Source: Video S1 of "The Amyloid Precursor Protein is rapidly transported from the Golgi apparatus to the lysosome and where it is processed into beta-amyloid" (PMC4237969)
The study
The authors switch on a photoactivatable fluorescent tag on APP in the Golgi apparatus of living cells, then follow the tagged protein by confocal microscopy with markers for other compartments.

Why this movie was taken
It is the basic experiment, with no drug named. It shows one SN56 cell (a cholinergic neuronal line) transfected with GalT-CFP (blue, Golgi), LAMP1-mRFP (red, lysosomes) and βAPP-paGFP (green), the last 112 amino acids of APP, wild type, with paGFP on the cytoplasmic tail. paGFP is only weakly fluorescent until hit by 405 nm light; green can also fade by photobleaching or if the tag disperses. Circles mark the irradiation targets on the Golgi. For the first 15 min, irradiation alternates with imaging; then the cell is only imaged. On-screen words say whether photoactivation is on. Single panel, confocal sections typically about 1 µm thick, roughly every 30 s; the clock in the last frame reads 1 h 1 min 45.8 s. Scale bar 5 µm.

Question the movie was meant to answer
Where is the green signal seen during and after photoactivation, and does its amount or distribution change over time?

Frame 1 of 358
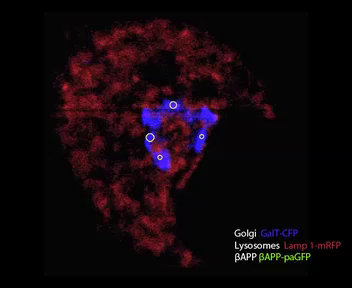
This cell is a cholinergic SN56 neuron-like cell making a short form of APP, and the experiment is about to mark the pool of that protein passing through its Golgi. APP is a membrane protein made in the ER, processed in the Golgi and sorted at the trans-Golgi network. In other work it goes to the plasma membrane and is then endocytosed, or travels more directly from the Golgi to lysosomes with the adaptor AP-3 (PMC5077117), with secretases cutting it along the way. Because paGFP sits on the cytoplasmic tail, it follows the construct and its C-terminal fragments; a tail freed by γ-secretase would disperse in the cytosol. Irradiating only the Golgi makes a pulse-chase: molecules there light up, and their later position shows where they went.

The cell is at baseline. GalT-CFP outlines a compact Golgi ribbon curving in a horseshoe around a central area that contains LAMP1 membranes, and the four targets lie on it. LAMP1-mRFP compartments, lysosomes and probably late endosomes, crowd a crescent of cytoplasm out to its tapering ends and come right up against the Golgi, so close apposition alone will not prove delivery. The large unlabelled region in the bay of the crescent, right beside the Golgi, is probably the nucleus; smaller gaps may be vacuoles. No βAPP-paGFP signal is detectable, as expected before activation, so its distribution cannot yet be read.

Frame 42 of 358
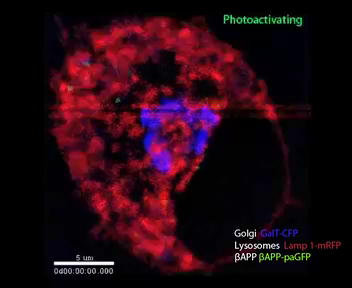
The pulse is only just starting, and the Golgi pool of βAPP is not yet visibly marked. The clock reads zero as photoactivation is announced, and the irradiated ribbon shows GalT-CFP but no clear βAPP-paGFP. The few faint specks in that channel lie mostly in the peripheral cytoplasm, away from the targets. They are probably noise, autofluorescence or slight pre-activation, and serve as the background against which later puncta must be judged.

The Golgi and lysosomes occupy exactly the places they did before, probably because this is the same scan displayed more brightly, so it says nothing about their movement. The brighter LAMP1-mRFP now shows a thin LAMP1-bearing strand joining the two tapering ends of the crescent. It is probably the rim of cytoplasm around the far side of the nucleus, which would be the large unlabelled oval, roughly 9 by 12 µm, beside the Golgi. LAMP1 signal now also overlaps parts of the Golgi; this could be newly made LAMP1 in transit or lysosomes within the section's thickness, so βAPP–LAMP1 overlap there would be weak evidence of lysosomal delivery.

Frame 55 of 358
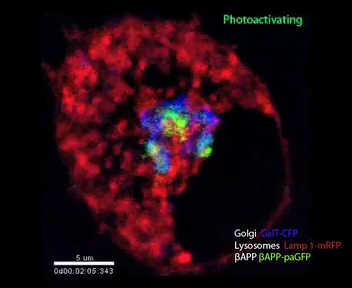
The pulse has now marked a βAPP pool at the Golgi, and that pool is spreading along the ribbon. By 25 s βAPP-paGFP is bright in a compact patch on the inner face of the ribbon's arch, with weaker signal on both arms. These first patches lie about 0.6–1.3 µm from the marked targets, all displaced the same way, so the light probably fell slightly off the drawn circles and closer to the hollow. By about 2 min βAPP extends through much of the arch and down the arms, overlapping GalT-CFP, while the first patch looks more diffuse. Repeated irradiation adds activated molecules, and lateral diffusion through connected cisternae probably carries them further; the two cannot be separated here.

βAPP also reaches LAMP1-bearing membranes in the hollow of the horseshoe. This could be early export from the trans-Golgi network into adjacent endosomes or lysosomes, but with the first patch already at the hollow's edge, direct activation of βAPP there, or overlap within the section, would look the same. Peripheral lysosomes and the cytoplasmic rim around the nucleus show no clear βAPP, so distant delivery is not yet visible. The earlier peripheral specks have largely gone, which supports reading them as background.

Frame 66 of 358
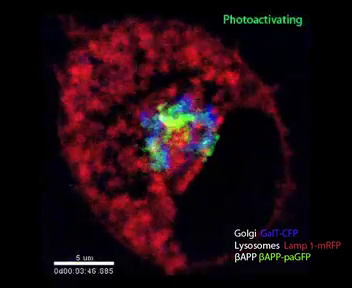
The activated βAPP pool is building up in the Golgi faster than it leaves or bleaches. Between about 2 and 4 min, βAPP-paGFP on the inner face of the arch grows from a mottled patch into a brighter, continuous band. Both arms also gain signal where GalT-CFP lies, so more of the ribbon is now marked. Each irradiation probably converts more resident and newly arriving βAPP, while diffusion along connected cisternae fills in between the targets. The band's inner position might reflect trans-Golgi enrichment, but GalT-CFP alone cannot establish that.

In the hollow, βAPP still overlaps LAMP1 along the edge of the band, but this overlap has not clearly grown with the Golgi signal, so it does not yet strengthen the case for export. A spot on one arm where all three markers coincide brightens and then weakens, which could be a moving compartment or a focus shift. Lysosomes farther out shuffle locally and remain without clear βAPP.

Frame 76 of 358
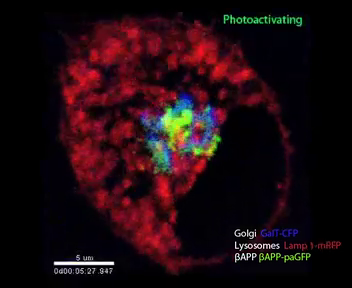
ΒAPP is now concentrating in membranes beside the Golgi ribbon as well as within it, the first hint that some of the pulse may be moving on. Between about 4 and 5.5 min, the βAPP-paGFP band under the arch thickens into a lobed mass. It extends into the hollow, where its overlap with LAMP1-mRFP grows after showing little increase earlier. At the tip of the arm nearest the nucleus, a small βAPP focus becomes a bright, beaded arc with little GalT-CFP but some LAMP1. The opposite arm changes little.

This uneven gain suggests sorting into trans-Golgi or adjacent endosomal and lysosomal membranes, since simple diffusion should even out along the ribbon. Continuing irradiation near these sites could also activate βAPP already there, and LAMP1 compartments look more discrete by 5 min, so a slight focus shift may contribute. Most peripheral lysosomes still lack clear βAPP; a rare faint speck near the Golgi is not enough to show a carrier.

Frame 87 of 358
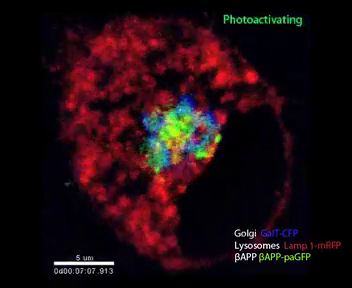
ΒAPP is spreading further into the LAMP1-rich membranes enclosed by the Golgi, although most of the pulse stays in the Golgi region. Between about 5.5 and 7 min, the lobed βAPP-paGFP mass under the arch extends deeper into the hollow, and LAMP1 membranes that were largely unmarked at its lower edge now carry βAPP. At the arm tip beside the nucleus, the beaded arc resolves into separate bright bodies, partly overlapping LAMP1. Such clustering fits βAPP collecting in endosomes or lysosomes, but continuing local activation and section overlap remain alternatives.

The opposite arm, nearly unchanged before, now gains βAPP toward its tip, so the ribbon itself is still filling. Small βAPP-positive shapes, one curved, appear just outside the ribbon at about 6.3 and 6.7 min. They could be export carriers, but each is seen at only one time point, so neither origin nor destination can be traced. Peripheral lysosomes still show no clear βAPP.

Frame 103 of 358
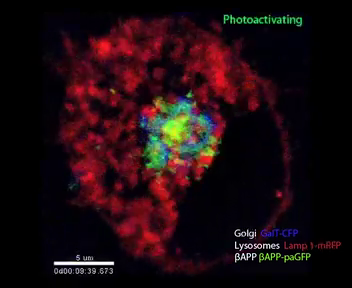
The marked βAPP pool has stopped growing for now: its total is about the same at 9.7 min as at 7 min, although irradiation continues. New activation is therefore being offset, whether by export, bleaching or fewer molecules left to activate. Within this steady total βAPP-paGFP shifts: it stays brightest in the core, overlapping LAMP1-mRFP, but dims slightly there while the top of the arch gains. The ribbon looks more fully marked partly because GalT-CFP has faded to well under its starting level. Irradiation probably bleaches CFP, since it fades likewise in a nocodazole-treated cell of the same study whose Golgi stays in place.

At the arm tip beside the nucleus, the βAPP-rich bodies do not simply accumulate. They merge, overlap LAMP1 more by about 8.4 min, stretch along the nuclear edge, then give way to strongly LAMP1-positive bodies with only patchy βAPP. This fits mobile endosomes or lysosomes exchanging places or fusing, though bleaching or focus could also lower the signal. βAPP–LAMP1 overlap also comes and goes on the arch's outer face.

Isolated βAPP specks lie outside the ribbon at 8.4 min and, farther out beside LAMP1 membranes, at 9.7 min. They may be carriers, but neither can be traced from the Golgi. Most peripheral lysosomes remain unmarked.

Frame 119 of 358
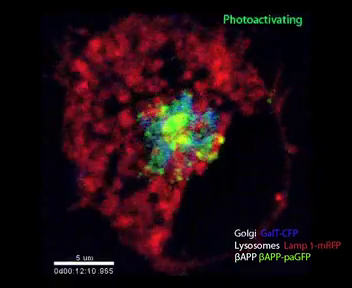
ΒAPP is now concentrating unevenly around the Golgi, and its total rises slightly to a peak at about 11.8 min. Between about 9.7 and 12.2 min, the mottled βAPP-paGFP core condenses into a compact bright mass. Its upper part shows less LAMP1-mRFP overlap than before, while a body just below it carries both markers. Meanwhile the arm away from the nucleus looks patchier and weaker in βAPP. Sorting into trans-Golgi or endosomal membranes could do this, but so could targeted reactivation of the core or a focus shift.

The LAMP1-rich bodies at the arm tip beside the nucleus regain βAPP from about 10.9 min, and a cluster outside the arch gains it by 11.8 min. This favours βAPP entry into juxta-Golgi lysosomes or late endosomes, without excluding local activation.

Specks where the cytoplasm narrows into the rim around the nucleus appear by 11.3 min and persist through 12.2 min, making them better carrier candidates than single-frame specks, though their origin is unseen. Most peripheral lysosomes remain unmarked.

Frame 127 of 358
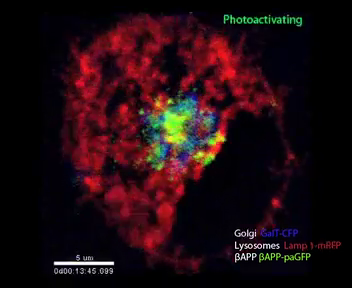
The marked βAPP pool has passed its peak and is beginning to fall, although irradiation continues: its signal drops by about an eighth between 12.2 and 13.8 min while GalT-CFP hardly changes. What remains is still held in the Golgi region, but its brightest part now shares more space with LAMP1 membranes. The compact βAPP-paGFP mass and the double-positive body below it draw together into one uneven patch, and LAMP1-mRFP overlap returns to its upper part by the end. The earlier low-LAMP1 condensation was therefore short-lived and is weak evidence for stable sorting. Endosomes or lysosomes moving against, or fusing with, βAPP-rich membranes could explain this, as could a focus shift; larger, rounder LAMP1 bodies appearing in the lower cytoplasm suggest the section may have changed.

Along the nuclear edge, LAMP1 bodies line up as a strip with discrete βAPP patches, while the adjoining ribbon loses βAPP. That fits local transfer, but bleaching or focus could contribute. βAPP persists in the cluster outside the arch and, more faintly, at the base of the nuclear rim. Most peripheral lysosomes remain unmarked, so any delivery is still mainly juxta-Golgi.

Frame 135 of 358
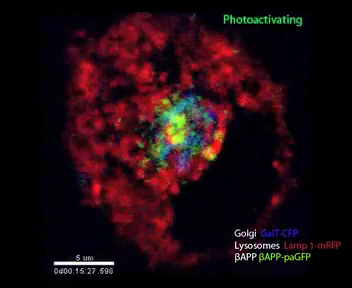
The βAPP pool is now clearly shrinking even though irradiation continues: by 15.5 min its signal is about a third below the peak at 11.8 min, so loss outpaces new activation. Between about 13.8 and 15.5 min, the bright βAPP-paGFP core holds until about 14.3 min, then narrows and breaks into smaller patches, with LAMP1-mRFP stronger along its lower flank. GalT-CFP-bearing membranes around it keep weaker βAPP. Export into endosomes or lysosomes could drain the core, but bleaching, fewer molecules left to activate or a focus shift would also dim it. A nocodazole-treated cell from the same study, irradiated similarly, loses less than a tenth of its Golgi βAPP by 14 min, which favours microtubule-dependent exit; the LAMP1 pattern here also changes across the whole cell by 15.5 min.

Beside the nucleus, βAPP shrinks to a few foci on strongly LAMP1-positive bodies. The cluster outside the arch forms a compact double-positive body at 14.3–14.9 min, then fades, which shows that this overlap is dynamic but not that βAPP is degraded. The candidate carriers at the base of the nuclear rim are no longer clear at the end. A few faint specks lie among more distant lysosomes, most of which remain unmarked.

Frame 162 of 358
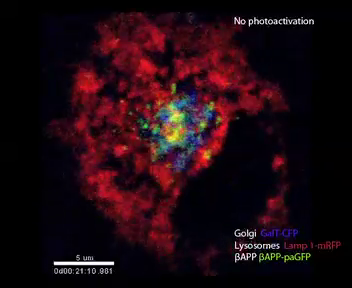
The chase has begun: with irradiation off from about 16 min, no new βAPP is being activated, and the marked pool keeps falling, by over a quarter by 21 min, while small bodies around the Golgi hold on. About ten discrete βAPP-paGFP puncta flank the ribbon, most at about 19 min, and they stand out as the diffuse signal between them drops. One or more recur in the LAMP1-poor gap beside it from 18.9 min, and a body just outside the arch recurs at nearly the same place from about 18 min, looking elongated at 21.2 min. Local activation can no longer create such puncta, so export in vesicles or tubules is now more likely, though no budding is resolved, some were already present during irradiation, and focus shifts could still reveal them.

The core persists but dims by the end, and its lower half increasingly shares signal with LAMP1-mRFP, at 17.2 min partly as a ring-like body. This fits transfer into juxta-Golgi endosomes or lysosomes; bleaching may contribute to the dimming. Several puncta carry little LAMP1, so they are probably carriers or early endosomes. Beside the nucleus, double-positive foci wane and return, while most peripheral lysosomes remain unmarked.

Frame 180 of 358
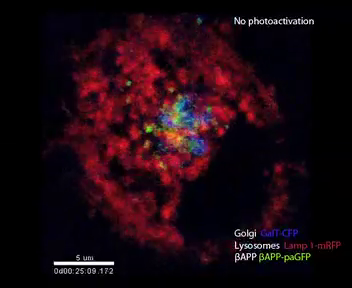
The marked βAPP pool is now draining from the Golgi core, and no irradiation is replacing it. Between about 21 and 25 min, βAPP-paGFP in the core breaks up and dims, and the total falls by about two-fifths while GalT-CFP loses only about a tenth, so the Golgi has not simply left the section. The lower core shifts toward LAMP1-mRFP, with βAPP still present at 25.2 min, which fits transfer into juxta-Golgi lysosomes. Faster loss of βAPP from a mixed region, through bleaching or degradation, would look similar.

The βAPP body in the LAMP1-poor gap beside the ribbon recurs throughout, looks drawn out at 22.9 min and stays bright as the core fades. It is probably a carrier or early endosome that outlasts single frames. A smaller punctum among more distant lysosomes persists from 24.0 to 25.2 min, stronger evidence of peripheral βAPP than earlier one-off specks, though its route is unseen.

The double-positive focus beside the nucleus has faded, but the LAMP1 pattern also shifts by 25.2 min, so focus may contribute. Most peripheral lysosomes remain unmarked.

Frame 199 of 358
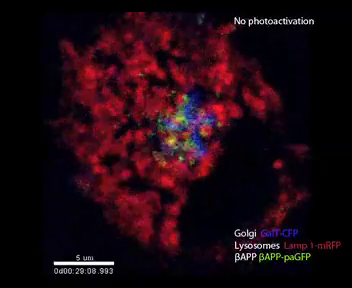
The marked βAPP pool keeps shrinking, but unevenly, as small bodies around the Golgi turn over. Between about 25 and 29 min, the upper core regains a bright βAPP-paGFP focus at 26.3–26.9 min before breaking up again. With irradiation off, that recovery must come from moving membranes or a focus shift, so the earlier dimming was not all irreversible loss. The lower core, a broad βAPP–LAMP1 patch until about 27.5 min, contracts to one compact double-positive body by 29.1 min. This fits βAPP being retained in a juxta-Golgi lysosome or late endosome while neighbouring signal is lost or moves away.

The body in the gap beside the ribbon meets a LAMP1 structure at 26.3 min, then fades; docking or fusion is possible, but no transfer is resolved. A βAPP body just outside the arch, seen there repeatedly since about 18 min, stays within about 1 µm of the same place until about 28 min, then weakens. It also carries some LAMP1, so it is more like a tethered or slow endosome than a passing carrier. The distant punctum disappears after 25.7 min. GalT-CFP still marks the Golgi, and most peripheral lysosomes remain without clear βAPP; faint specks in the rim around the nucleus are near background.

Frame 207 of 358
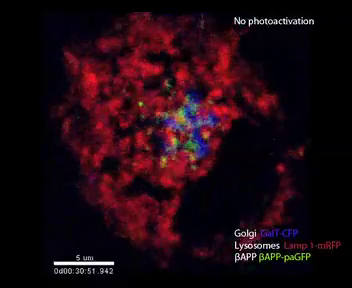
The marked βAPP pool is still being passed among membranes around the Golgi rather than simply fading in place. By about 29.7 min, βAPP-paGFP brightens beside one GalT-CFP arm with little LAMP1-mRFP, spreads along that arm by 30.3 min, then weakens. With irradiation off, membrane movement, βAPP redistribution or a focus shift must explain this gain. The compact double-positive body weakens and loses its outline over the same period, so the retention I suggested there was not stable. Smaller double-positive bodies are clear just below the Golgi by 30.9 min, and fit continuing exchange with juxta-Golgi lysosomes or late endosomes.

Farther out, a sharp βAPP punctum appears about 2 µm from the ribbon at 30.3 min and holds nearly the same place at 30.9 min. It is probably a carrier or endosome, paused or tethered, though its arrival is unseen. A curved βAPP body in the LAMP1-poor gap outside the arch is seen only at 30.9 min. Most peripheral lysosomes remain unmarked.

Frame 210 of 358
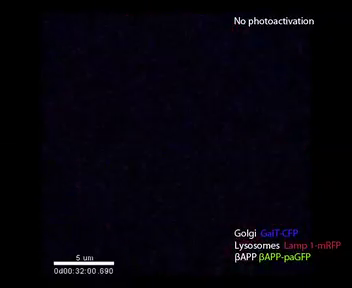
Nothing can be read about βAPP trafficking at this time point, because the whole cell goes dark in a single step. GalT-CFP, LAMP1-mRFP and βAPP-paGFP all vanish together between 30.9 and 32.0 min, along with the rim around the nucleus. These proteins sit in different membranes and have different fates, so export, degradation or release of the APP tail would not remove them all at once. Bleaching would be expected to dim them gradually. An acquisition or focus interruption is much more likely than a cellular event, and the clock also jumps about 69 s rather than the usual 30 s or so.

The marked pool is therefore unobserved, not shown to be lost. The punctum about 2 µm from the ribbon and the curved body outside the arch cannot be followed across this gap. If signal returns, the Golgi and lysosome patterns will have to show whether the same section is in view before any βAPP change is called transport.

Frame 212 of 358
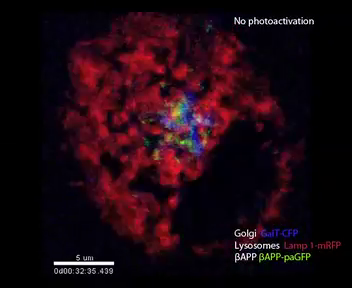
The marked βAPP pool survived the dark gap, still concentrated at the Golgi and with nearly the same total signal as before it. All three markers return together within about 35 s with irradiation off, which confirms an imaging interruption; new synthesis or reactivation could not restore the βAPP-paGFP signal this way.

By 32.6 min, βAPP lies beside and partly over the GalT-CFP membranes. One patch shares signal with LAMP1-mRFP, while a short bright body abutting the lower ribbon carries little LAMP1. Smaller double-positive foci below fit continuing exchange with late endosomes or lysosomes. βAPP also marks a body in a LAMP1-poor gap, probably a carrier or endosome, but it cannot be matched to an earlier punctum. The Golgi looks more fragmented, so a changed section is possible and transport across the gap cannot be inferred.

The rim of LAMP1-bearing cytoplasm still encloses the nucleus beside the Golgi and shows no clear βAPP. Most peripheral lysosomes remain unmarked.

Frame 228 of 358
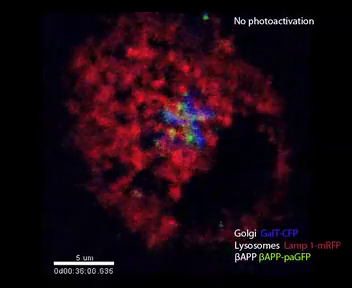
The remaining βAPP is thinning out of the Golgi membranes: between about 32.6 and 36.0 min its total falls by about a third, against about a tenth for GalT-CFP. The βAPP-paGFP patch on the upper ribbon, which overlapped LAMP1-mRFP, shrinks to weak foci although GalT-CFP stays clear. Export could drain it, but bleaching or degradation could also contribute. The body abutting the lower ribbon persists, strengthens around 34.3–34.9 min, then becomes more compact, so this loss is uneven; it is probably a trans-Golgi or endosomal site holding βAPP. A punctum just below the Golgi sharpens by 34.9 min and is only faint at 36.0 min.

Farther out, a small body about 6 µm from the Golgi recurs from 33.2 to 36.0 min beside or over LAMP1 membranes. It also carries signal in the GalT-CFP channel, so autofluorescence is possible and it is not secure evidence for βAPP in peripheral endosomes or lysosomes. A speck at the cell edge persists and brightens, but earlier also carried signal in the GalT-CFP channel, so it may be autofluorescent. Most peripheral lysosomes remain unmarked.

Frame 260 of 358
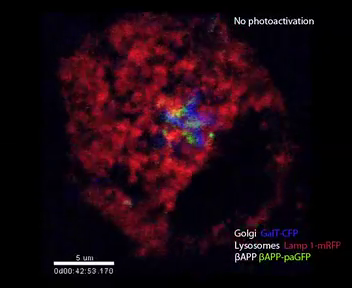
The remaining βAPP is no longer draining steadily from the Golgi region; it keeps regrouping at a few sites where Golgi and LAMP1 membranes meet. The upper patch, which I described as thinning out, re-forms as a compact βAPP-paGFP focus by about 39.5–40 min, between GalT-CFP and LAMP1-mRFP membranes, and overlaps LAMP1 more by 42.9 min. With irradiation off, membrane movement, βAPP redistribution or focus must explain this recovery. The growing overlap fits transfer to a juxta-Golgi late endosome or lysosome, but faster βAPP fading would shift the balance similarly.

βAPP on the lower ribbon weakens after about 36.6 min and partly recovers by the end, while the LAMP1-rich body beside it keeps some βAPP. A bright, LAMP1-poor punctum at the nuclear edge appears only at 42.9 min; it may be a carrier.

The pale body about 6 µm away recurs and drifts slowly with the surrounding cytoplasm, still with signal in all three channels, so it remains poor evidence of peripheral delivery. Most peripheral lysosomes remain unmarked.

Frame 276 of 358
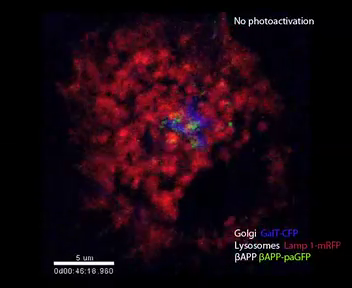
The βAPP seen at the Golgi roughly halves by 46.3 min, but GalT-CFP falls by over a third in the same three frames, so much of this drop is probably the Golgi leaving the section rather than βAPP leaving the Golgi. Before that, βAPP shifts among Golgi and adjoining LAMP1 membranes with no clear directed outflow. The upper focus is brightest at 43.5 min, blends with LAMP1-mRFP by 44.6 min and breaks into weaker foci by 46.3 min. This fits βAPP entering a juxta-Golgi late endosome or lysosome and then dispersing or fading, but no transfer is resolved. Meanwhile βAPP-paGFP in the middle of the ribbon, a diffuse patch at 43.5 min, gathers into a compact focus by 45.2 min, while the lower-ribbon patch weakens at the end. The LAMP1 body beside it has more obvious βAPP overlap by 46.3 min.

The nuclear-edge punctum is gone by 43.5 min; another appears nearly 2 µm from the ribbon only at 46.3 min, so the two cannot be linked as one moving carrier. LAMP1 bodies and the nuclear outline also change across the cell at 46.3 min, which supports a changed section. Most peripheral lysosomes remain unmarked.

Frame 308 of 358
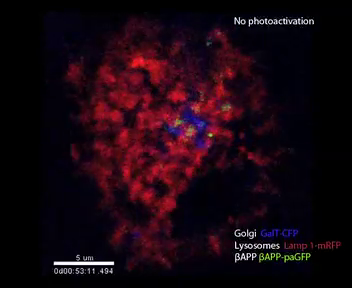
Little βAPP remains at the ribbon or on the LAMP1 membranes there, while one compact βAPP body outlasts it. The punctum seen at 46.3 min is probably that body: one recurs at closely spaced positions to 53.2 min, ending within about 1 µm of the ribbon. It shifts by only about 2 µm in 7 min, inward toward the Golgi, so it could be a slow endosome or a returning carrier but does not support outward export. Its varying brightness and the gaps between time points leave its identity uncertain.

βAPP on the lower ribbon persists to 48.6 min, then largely disappears while some GalT-CFP remains. The mid-ribbon focus shares more signal with LAMP1-mRFP by 50.3 min and is mottled at the end. Transfer, bleaching or degradation could contribute, but the section is also changing: GalT-CFP is down too, and LAMP1 membranes come into view where the nucleus had been clear. βAPP loss over this stretch therefore cannot be measured securely.

A pale body about 2 µm out recurs, but its apparent GalT-CFP signal makes autofluorescence possible. Most peripheral lysosomes remain unmarked.

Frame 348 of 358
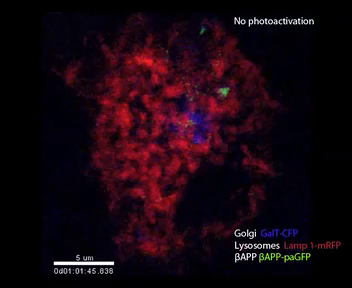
By an hour, little βAPP remains visible at the Golgi, and its last decline is stepwise. Two βAPP-paGFP foci among GalT-CFP and LAMP1-mRFP membranes persist or brighten until about 57.2 min. By 58.9 min they have collapsed into mottled βAPP on LAMP1 membranes in the hollow, and only a thin remnant is left at 61.8 min. GalT-CFP brightens around 55.5–56 min and then drops by well over half across the same steps, so the recovery and collapse are probably mostly the Golgi moving into and out of the section. GalT-CFP partly recovers by the end while βAPP does not, so some βAPP may truly have been lost. Transfer into juxta-Golgi lysosomes followed by degradation or γ-secretase release of the tail would fit, but cumulative bleaching could also remove the signal.

The compact punctum beside the ribbon stays nearly in place, varies in brightness and is gone by 61.8 min, so it was a slow or tethered body rather than a progressing carrier.

The pale body, now 2–3 µm out, and the cell-edge speck look brighter and greener at the end. Their earlier GalT-CFP-channel signal keeps autofluorescence likely, so they are not secure evidence of delivery. Most peripheral lysosomes remain unmarked.

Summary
APP is sorted in the Golgi. Activating tail-tagged βAPP there marks a pool that can be followed without relabelling once irradiation stops. At first no βAPP was visible. From about 25 s it appeared at the ribbon's inner face, and it spread through GalT-CFP membranes and into the LAMP1-rich hollow by 7 min, probably by repeated activation plus diffusion or transfer. The total then nearly levelled off, peaked at about 11.8 min and fell by about a third by 15.5 min despite continued irradiation, so loss outpaced activation before the pulse ended.

After irradiation ended at about 16 min, the core broke up and its remaining βAPP shared more signal with LAMP1. About ten small βAPP bodies, several poor in LAMP1, stayed around the Golgi to 31 min as the total fell. All channels went dark near 32 min, then returned, showing an imaging interruption. By 44.6 min βAPP was about 15% of its level at the end of the pulse, while GalT-CFP had changed by only about a tenth. After that GalT-CFP also dropped and the section shifted across the nucleus, so the final fade to a thin remnant at 61.8 min is partly a change of view.

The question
Location is fairly clear: during activation βAPP lies mainly on the Golgi and adjoining LAMP1 membranes (frame 87). Afterwards it occupies the Golgi core, juxta-Golgi LAMP1 membranes and small nearby bodies (frame 162). Its amount rises, peaks and falls, leaving little near the Golgi (frames 116, 212 and 268). Steady GalT-CFP from 16 to 44 min means that loss is not the Golgi leaving the section.

Bleaching is uncontrolled here, but treated cells in the study's other movies kept more signal over a similar chase: roughly 40% by 44 min with chloroquine, nearly 80% with a γ-secretase inhibitor, and about 40% by 42 min in a Swedish-mutant cell with export blocked. Bleaching thus probably contributes, while exit from the Golgi, lysosomal degradation and γ-secretase release of the tail explain the extra loss best. These are single cells of differing brightness, so this is support, not proof.

Rapid delivery to lysosomes near the Golgi is the likeliest reading. In related work about 30% of wild-type βAPP lay in LAMP1 compartments after 15 min, and nocodazole abolished this transport (PMC5077117). Here lysosomes are so crowded that overlap in the pulse was no greater than when the LAMP1 pattern was displaced slightly; a modest excess appeared only during the chase. No carrier was followed from Golgi to lysosome, and single export vesicles are below confocal resolution. Most peripheral lysosomes never showed clear βAPP.

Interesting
1. βAPP stayed within a few micrometres of the Golgi, and no βAPP outlined the cell surface, whereas the γ-secretase-inhibited cell showed a labelled outline. Delivery may be to a juxta-Golgi lysosomal or late-endosomal population, with βAPP cut before it builds up elsewhere, or surface βAPP may be too dilute here. Spatial bias: fairly sure; cause: unsure. Test with three-dimensional imaging, Rab7 and acidity markers, a surface label, and lysosomal or γ-secretase inhibition with a bleaching control.

2. Some βAPP bodies lingered near the Golgi: one outside the arch stayed within about 1 µm for 10 min, and another drifted about 2 µm toward the Golgi, then stayed nearly in place. They could be tethered endosomes or retrograde carriers. Presence: fairly sure; identity: low confidence. Test with Rab5, EEA1 and retromer markers, faster imaging, and endocytosis or microtubule inhibition.

3. βAPP began falling while irradiation was still on, whereas a nocodazole-treated cell lost less than a tenth from its peak by 14 min. Microtubule-dependent exit may speed up or catch up with activation, or irradiation may have exhausted the activatable pool and bleached part of it. Moderate confidence in the fall, low in the cause. Test by varying pulse length and laser dose with and without nocodazole in full stacks. GalT-CFP fading under irradiation occurs in that cell too, so it need not mean that the Golgi was remodelled.

